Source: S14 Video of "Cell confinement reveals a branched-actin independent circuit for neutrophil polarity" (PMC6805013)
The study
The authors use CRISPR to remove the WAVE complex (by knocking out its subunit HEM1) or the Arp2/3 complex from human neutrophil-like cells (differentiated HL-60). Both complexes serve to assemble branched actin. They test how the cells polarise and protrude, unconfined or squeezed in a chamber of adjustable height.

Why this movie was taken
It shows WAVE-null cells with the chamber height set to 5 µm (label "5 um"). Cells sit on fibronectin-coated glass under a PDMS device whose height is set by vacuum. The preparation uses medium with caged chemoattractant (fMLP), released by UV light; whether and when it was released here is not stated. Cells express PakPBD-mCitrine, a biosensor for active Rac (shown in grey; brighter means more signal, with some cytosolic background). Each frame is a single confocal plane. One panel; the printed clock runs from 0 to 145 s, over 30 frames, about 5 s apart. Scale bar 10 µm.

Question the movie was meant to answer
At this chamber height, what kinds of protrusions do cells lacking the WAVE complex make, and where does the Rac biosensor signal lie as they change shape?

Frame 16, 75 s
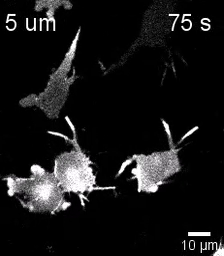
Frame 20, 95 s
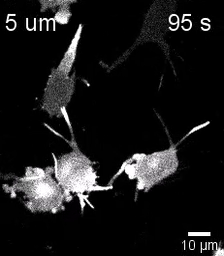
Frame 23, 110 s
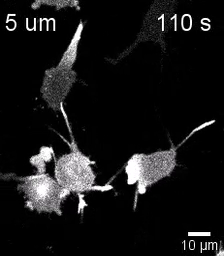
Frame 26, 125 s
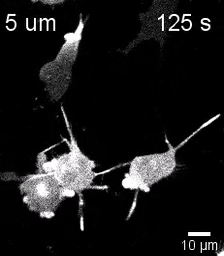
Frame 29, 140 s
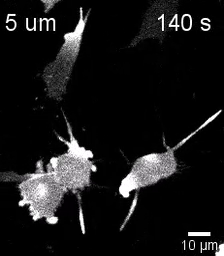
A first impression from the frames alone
Long arms rise from the Rac-poor pole, and shorten or dim in the one cell that moves Rac to their base. Seen: at 80-100 s the upper paired cell's probe patch lies on the side away from its two long upward arms, and the cone at their base is the dimmest part of the cell. The right-hand cell also keeps its bright cap at the end opposite its long upper arm. At 135-145 s the upper paired cell forms a saturated cap at the arm base, and its arms become shorter and fainter. Known: active Rac normally marks where a neutrophil protrudes. Inference: the long arms may be a protrusion class that local Rac does not drive, and may even antagonise, for example linear bundles or tension-bearing tethers, while knobs follow Rac. This would split the WAVE-null protrusions into Rac-associated and Rac-independent types. The notes stress bright outer arm segments and do not draw this base-to-body relation.

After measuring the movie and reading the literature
Long arms do not consistently avoid Rac-rich sides
In two squeezed neutrophil-like cells lacking the WAVE complex, some long arms stand over a dim part of the cell for a while, but two of the seven arms measured start growing from Rac-bright edge, and all seven carry bright Rac-probe signal somewhere in their outer half, so a separate Rac-independent kind of protrusion is not shown.

What is missing comes first. There is no membrane marker, depth series or Rac manipulation, so whether Rac drives or opposes the arms cannot be tested in this movie. What can be tested is whether arms rise from Rac-poor rim and lose out when Rac arrives. Seven arms on two WAVE-null cells were measured.

Some of the first reader's events are real. The paired cell's upward arm stands on rim at 0.70 of the cell's mean as it lengthens, and on rim at 1.32 as it fades. The right cell's upper arm grows by more than 50 px, mostly over dim rim opposite the cap. The paired cell's downward arm lengthens from the dim pole late on. The fading arm's shortening is less secure: the thresholded track falls from about 45 to 30 px, but faint strands still reach about 41 px, and a re-measurement disagreed.

The rule fails on other arms of the same cells. The right cell's left arm has a bright base in all 12 of its growing frames. Its lower arm starts beside the saturated cap at 1.35. The paired cell's right arm vanishes as its base dims, and a sister arm is lost without any base rise. Over seven arms, base signal and growth are unrelated (mean r = 0.03, p = 0.82), and lags do not rescue it. In weak-confinement movie S6, bases in two cells are at or above the rim mean (1.21 and 1.05). One result leans the reader's way: 63 of 95 growing arm-frames have a base below average, but the median is only 0.94.

The arms are not poor in probe. The outer half peaks above the body-rim mean in 116 of 135 arm-frames, in all seven arms. In four arms, and weakly a fifth, a bright segment moves outward and leaves a dim base; two do not show this, and the outer half is brighter than the inner in only 58 of 135 arm-frames. Outward movement is thus a partial explanation, alongside thin shafts seen in one plane. A thin tube should hold little cytosolic probe, so its brightness suggests active Rac, but that remains inference.

The one fading arm is a single event. It lies at a neighbouring cell around then, and its dimming overlaps the brightening at its base, so contact, competition with new knobs, or focus could each explain it.

The paper shows probe-bright WAVE-null fingers (Figs 2B, 4F, S4B) and says polarity and protrusion shape can be separated. It does not, in what was read, plot arm growth against base Rac. The proposed two-class split is not supported.

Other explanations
(1) Rac-independent arms antagonised by local Rac. For: A (partly threshold-dependent), C after frame 23, E opposite the cap, 63 of 95 growing arm-frames below 1. Against: H, G, D; F lost without a base rise; pooled r = 0.03; S6 bases; outer-half signal above rim mean in all seven arms. About 10%.
(2) Competition for membrane or probe: new knobs at A's base drain A. For: A dims as knobs form (frames 26-30). Against: G grows beside a cap; arm C of the same cell lengthens at that time. For A alone, about 25%.
(3) Contact: A's tip lies at the elongated cell around frames 20-24 and fades after. One event; for A alone, about 25%.
(4) Optics: single plane in a 5 um gap; thin cones and tilted arms dim or vanish. For: F fades before its length changes. Does not by itself make H, G or the cap. Partial cause, about 40%.
(5) Retraction fibres or tethers. Against: E lengthens by about 50 px with an advancing bright end. About 7%.

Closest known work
PMC6805013 (source, opened): nearest. Same cells, probe and protrusions; probe-bright fingers, and polarity separable from protrusion shape. Left over: the per-arm base measurement, which is mostly negative.
PMC8185649 (passages opened): WAVE-null dHL-60 cells lack sheet-like protrusions; filopodia-like structures carry IRSp53 and exclude WAVE. The passages read do not treat Rac at arm bases.
PMC13279283 (passages opened): in HL-60 cells Rac at one pole raises Rho at the other, and contractility or blebbing may raise Rac distally. Related pole logic; passages read do not concern WAVE-null arms.
PMC4900667, PMC9511706: search abstracts only, not opened.

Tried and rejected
Antagonism over seven arms: null at zero lag (p = 0.82) and weak at lags of 3 frames either way; the same measure gives -0.59 for A. Rac-poor base as a rule: rejected by H, G, D and S6. Moving bright segment as a rule for all arms: rejected by D and H. My first wording, that nearly all arms have a brighter outer part, was too strong: outer exceeds inner in 58 of 135 arm-frames. Cap-before-retraction order in A: not separable. Limits: fixed bases; straight-line profiles bias bent arms; arms within a cell not independent; a 5-frame median removed tracking jumps; saturation.

